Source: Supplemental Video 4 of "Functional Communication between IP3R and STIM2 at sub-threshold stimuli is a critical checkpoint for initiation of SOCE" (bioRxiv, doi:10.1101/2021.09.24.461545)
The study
The authors used CRISPR/Cas9 to put the yellow fluorescent protein mVenus on the native STIM2 of human HEK293 cells (STIM2-KI cells). STIM2 is a calcium-sensing protein in the membrane of the endoplasmic reticulum (ER). They ask what controls its distribution and movement near the plasma membrane, at rest and after stimulation.

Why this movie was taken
It tests the role of IP3 receptors, the channels that release calcium from the ER. Cells were treated with siRNAs against all three IP3 receptor subtypes (label "SiIP3Rs (TKD)"). One panel, greyscale: brightness is mVenus-STIM2, imaged by TIRF microscopy, which shows only a thin layer next to the coverslip. One frame every 10 s; the printed clock runs from 00:00 to 05:00 (min:s). The first part is labelled "Basal"; the agonist carbachol (CCh) is then added, from about frame 12 according to the legend. The frame label and legend give 100 µM CCh, though the main text cites this video alongside 1 µM. No scale bar is visible.

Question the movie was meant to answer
In cells with IP3 receptors knocked down, how is the STIM2 signal near the plasma membrane distributed before carbachol, and does its pattern, number of spots or brightness change afterwards?

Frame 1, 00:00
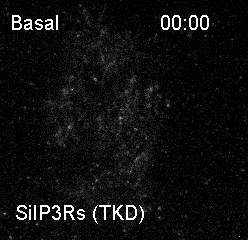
STIM2 spans the ER membrane, with a calcium-binding EF-hand domain inside the ER and a tail in the cytosol. When luminal calcium falls, STIM proteins cluster, their tails bind lipids of the plasma membrane, and they gather at ER-plasma membrane junctions, where they can open Orai calcium channels. STIM2 is known to release calcium more readily than STIM1, so a fraction can be active even in resting cells. Carbachol normally acts through muscarinic receptors, Gq and phospholipase C to make IP3, which opens IP3 receptors and drains the ER. Here all three subtypes are knocked down, so the test is whether STIM2 needs these channels to gather near the plasma membrane, at rest or after agonist.

Before agonist, most of the detectable STIM2 is spread thinly through ER close to the coverslip: the signal is a weak, patchy haze with a few faint streaks, possibly ER tubules. Only a few compact spots rise above it, probably small STIM2 clusters at junctions, though the dimmest cannot be told from noise. Native expression partly explains the low signal. Sparse clustering would fit a requirement for IP3 receptors, but without a control cell alongside, this frame cannot show that knockdown caused it.

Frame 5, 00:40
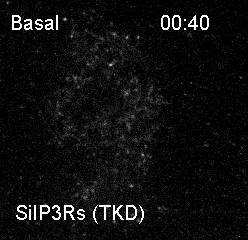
At rest, STIM2 in this knockdown cell stays mostly dispersed through the ER near the coverslip, and most of its bright spots are short-lived. The haze keeps about the same extent and brightness over 40 s. A few small spots hold their places from 00:00 to 00:10 and are fading or gone by 00:20; another appears in the upper part of the cell by 00:20 and stays until 00:30. Almost none of the bright starting spots is recognisable at 00:40. One exception is a small patch near the lower right edge, which holds STIM2 from 00:20 to 00:40.

STIM2 tethered firmly at junctions should stay put for longer, so most of these are probably small, weakly held clusters that form and disperse, or bits of ER moving in and out of the thin imaged layer. With 10 s between frames and such weak signal, those cannot be separated, and noise adds to the apparent turnover. The signal becomes somewhat more granular from 00:20. Fixed dots outside the cell are no sharper, so focus does not obviously explain it, but without brighter haze it is not clear recruitment.

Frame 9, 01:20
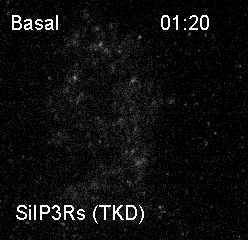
With no agonist yet, STIM2 in this knockdown cell remains mostly dispersed in the ER near the coverslip, but a few sites hold it for tens of seconds. The small patch near the lower right edge brightens further at 00:50 and is still there at 01:20, its outline shifting and its peak dimmer after 01:00. Another spot, on the upper right side of the cell, stays nearly in place from 01:00 to 01:20. Most other bright points are gone within one or two frames.

The lasting sites are probably ER-plasma membrane junctions where some STIM2 is held while molecules exchange, although a fold of ER resting close to the membrane would look similar. The earlier granular texture has softened into smoother haze by 01:20, so it was not the start of sustained recruitment. Fixed dots outside the cell have not softened with it, so defocus is not the obvious cause; bright points have probably dispersed or left the imaged layer.

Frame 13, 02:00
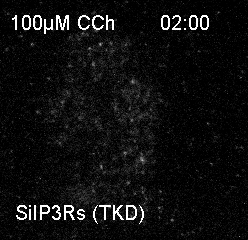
Through the end of rest, a few sites in this knockdown cell keep holding or regaining STIM2 while most of it stays dispersed in the ER. One spot near the top of the cell keeps its place in every frame from 01:20 to 02:00, and the site on the upper right side also stays detectable, more faintly from 01:30 to 01:50 and brighter at 02:00. The lower-right site sharpens at 01:30, fades by 01:50, then brightens again at 02:00 in nearly the same place, as expected if STIM2 molecules exchange at a lasting junction, although ER moving relative to the imaged layer could do the same. Similar faint dots also stay fixed outside the cell, so persistence alone does not prove a dim point is STIM2.

The 02:00 frame is the first labelled carbachol, and it shows no clear recruitment: the haze is no brighter, and the more granular texture was already present at 01:40. Receptors and phospholipase C should still work in this cell, so IP3 is probably being made, but with few channels to act on. At most about 10 s of exposure is too short to judge the response.

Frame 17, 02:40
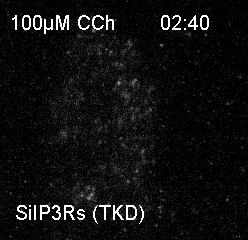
Forty seconds into carbachol, STIM2 in this knockdown cell still shows no cell-wide recruitment to the plasma membrane; it stays mostly dispersed in the ER, with small local gains and losses. The upper right site, already occupied at rest, still holds STIM2 in every frame, looks strongest at 02:30, and has a second compact spot beside it at 02:40. STIM2 also becomes more concentrated near the bottom of the cell: the haze there brightens at 02:30 by roughly a quarter over its resting level and condenses into a few spots by 02:40. The long-lived top spot brightens at 02:10 but is then lost. The general softening at 02:20 is probably defocus, since dots outside the cell fade too.

Most of these gains resemble the resting turnover. The bottom patch goes beyond its own resting range, so it could be a local response or a piece of ER settling closer to the membrane. If IP3 is being made, too few channels may remain to lower ER calcium enough to mobilise STIM2. It is too early to say so: in the paper's companion movie of a STIM2-KI cell with no knockdown label, also printed 100 µM carbachol, STIM2 brightness had not risen at 40 s either.

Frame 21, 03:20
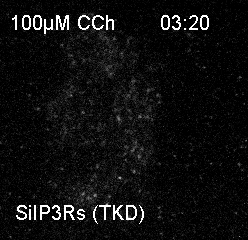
Eighty seconds into carbachol, STIM2 in this knockdown cell shows a brief burst of brighter clusters but no sustained build-up near the plasma membrane. At 02:50 compact spots stand out at the top, both sides and lower right edge together, and at 03:00 four mark the top; most have dimmed or gone by 03:20. Their number at the peak only slightly exceeds that of the busiest resting frames. Dots outside the cell do not sharpen with them, so this is not simply focus. The upper right site fades after 02:50 but stays faintly visible, and its companion is already gone by then. A group along the lower right edge remains, more weakly, at 03:20. The bottom patch also persists, loosening and condensing without clearly growing, while the haze elsewhere is about as bright as at 02:40.

This looks like continued exchange of STIM2 at a few favoured sites, probably junctions, though a short, small calcium release could give the same burst. The flat haze says little yet about the knockdown: in the companion cell with no knockdown label, also printed 100 µM carbachol, STIM2 brightness began to climb only about 75-90 s after addition. ER calcium is not measured here, and a delayed response is still possible.

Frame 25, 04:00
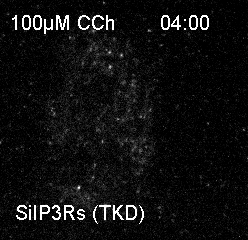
Two minutes into carbachol, STIM2 in this knockdown cell forms a few brighter, steadier clusters, but still shows no cell-wide recruitment: the haze has not clearly brightened, and most of the footprint lacks bright spots. Near the top, STIM2 returns at 03:30 to a site it had occupied until 03:10, and keeps its place there through 04:00. A neighbour joins it by 03:50, and another spot just below strengthens at 04:00, where one had flashed at 03:00. At the bottom, the earlier patch is looser, but one compact cluster stands out at 03:50 and remains at 04:00. A site on the right side holds STIM2 throughout, while a bright spot near the lower edge is lost after 03:30.

Repeated filling of the same places suggests that STIM2 is held at lasting junctions. The steadier clusters could reflect a weak, delayed response through residual IP3 receptors, since knockdown is rarely complete, or the same turnover seen at rest; dots outside the cell are no sharper, so focus is not the obvious reason. In the companion cell with no knockdown label, also printed 100 µM carbachol, STIM2 brightness had risen by about half at this time. Against that, the flat haze here argues against strong store depletion, though ER calcium itself is not measured.

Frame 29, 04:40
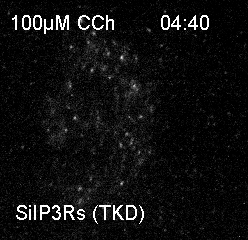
By 2 min 40 s into carbachol, STIM2 in this knockdown cell sits in more bright, discrete clusters than before, a modest gain without cell-wide recruitment. In the top group, the neighbour that joined by 03:50 dims at 04:10, then recovers in place and is brightest at 04:40, while the upper right site sharpens within its patch. Newer spots on the left side and near the top last two or more frames, several visible even in the softer 04:30 frame. The haze is no brighter overall, and the bottom patch, raised since 02:30, dims at 04:30. Turnover continues: the bottom cluster fades and returns in nearly the same place, and a spot that is bright below the top group at 04:10 and 04:20 weakens.

The brightest spots at 04:40 outnumber those in any resting frame, and more of them now survive from one frame to the next. Fixed dots outside the cell are no sharper, so focus does not explain the gain. This favours a weak, late mobilisation, probably through residual IP3 receptors or slow ER calcium loss, with STIM2 held longer at junctions. Ordinary drift in the resting turnover remains possible.

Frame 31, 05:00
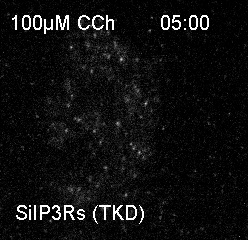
Three minutes into carbachol, STIM2 in this knockdown cell keeps the modest gain in bright clusters seen at 04:40, but the gain has not grown into cell-wide recruitment. STIM2 stays at the top cluster, at one site on the upper left and at one near the lower right edge, where it is brighter than at 04:40. A spot in the middle of the cell is present at 04:50 and stronger by 05:00. Turnover continues: the upper right cluster loosens into faint spots, the bottom one spreads into haze, and a right-edge spot brightens at 04:50 and then disappears. The haze is no brighter.

The brightest spots number about 16-19 per frame from 04:40 to 05:00, against about 7 on average and 11 at most at rest. About seven in ten bright spots last to the next frame, compared with about four in ten at rest. STIM2 therefore seems to be held longer at a limited set of sites, probably junctions, as a small residual calcium release could cause; spontaneous drift is not excluded. In the companion cell with no knockdown label, also printed 100 µM carbachol, STIM2 brightness had nearly doubled by this time. The lack of such a rise here fits a need for IP3 receptors to drain the ER after carbachol, but one cell without a calcium readout cannot prove it.

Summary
STIM2 senses ER calcium. When ER calcium falls, it clusters and binds the plasma membrane at ER-plasma membrane junctions. Carbachol normally lowers ER calcium by producing IP3, which opens IP3 receptors; here siRNA targeted all three subtypes. At rest (00:00-01:50), most detectable STIM2 formed a weak haze in ER near the coverslip, with a few small clusters. Many lasted only one or two frames, but sites at the upper right, top and lower right edge held or regained STIM2 for longer, probably at junctions. Carbachol, labelled from 02:00, caused no prompt recruitment. A patch at the bottom brightened by roughly a quarter from 02:30, and a burst of compact spots at 02:50-03:00 largely faded by 03:20. From 03:30 some clusters were steadier, and from 04:40 to 05:00 bright spots exceeded every resting frame, without brighter haze. Fixed dots outside the cell were no sharper, so focus does not explain this modest late change. Residual IP3 receptors, slow calcium loss or spontaneous fluctuation might.

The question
Before carbachol, STIM2 near the plasma membrane was mostly diffuse and dim, with few, largely short-lived spots (00:00, 01:20). Afterwards its overall brightness and extent did not clearly rise (02:40, 04:00, 05:00). The pattern became more punctate late: about 16-19 bright spots per frame at 04:40-05:00, against about 7 on average and 11 at most at rest, and about seven in ten lasted to the next frame instead of four in ten. So the cell shows a weak, late gain in clustering but no strong recruitment. Companion movies show the contrast. Two STIM2-KI cells with no knockdown label already have many compact, lasting clusters at rest. In one, printed 100 µM carbachol although its legend says 1 µM, STIM2 brightness began rising about 75-90 s after addition and had nearly doubled by 3 min. These comparisons fit a need for IP3 receptors both for resting clusters and for the response to carbachol, but each movie is one cell, and cells and display settings differ. With no knockdown check or calcium measurement, this movie alone cannot show that losing IP3 receptors caused its pattern.

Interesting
1. STIM2 returned to particular regions, notably the upper right and lower right edge, at rest and after carbachol, and refilled one top site at 03:30 after leaving it at 03:20. Lasting junctions could capture exchanging molecules. Confidence is moderate for recurrence, low for junction identity. Co-imaging a junction marker such as MAPPER, with faster frames and single-particle tracking, would test it.

2. Bright compact spots became more numerous and longer-lasting late while the haze did not brighten. STIM2 already near the membrane may have condensed into clusters, perhaps after slight calcium loss or phospholipase C-driven lipid changes. The change came 90-180 s after carbachol, when STIM2 in the companion cell was also rising, which fits a weakened response. Confidence is moderate for the change, low for carbachol as its cause. An ER calcium sensor, a PIP2 reporter, vehicle controls and complete IP3 receptor knockout would separate these.

3. An upper central zone stayed comparatively poor in STIM2 from 00:00 to 05:00, with more signal around it. ER may be sparse or farther from the plasma membrane there, or the membrane may be less closely attached. Confidence is moderate for the pattern, low for the cause. General ER and plasma-membrane markers in TIRF would distinguish these.

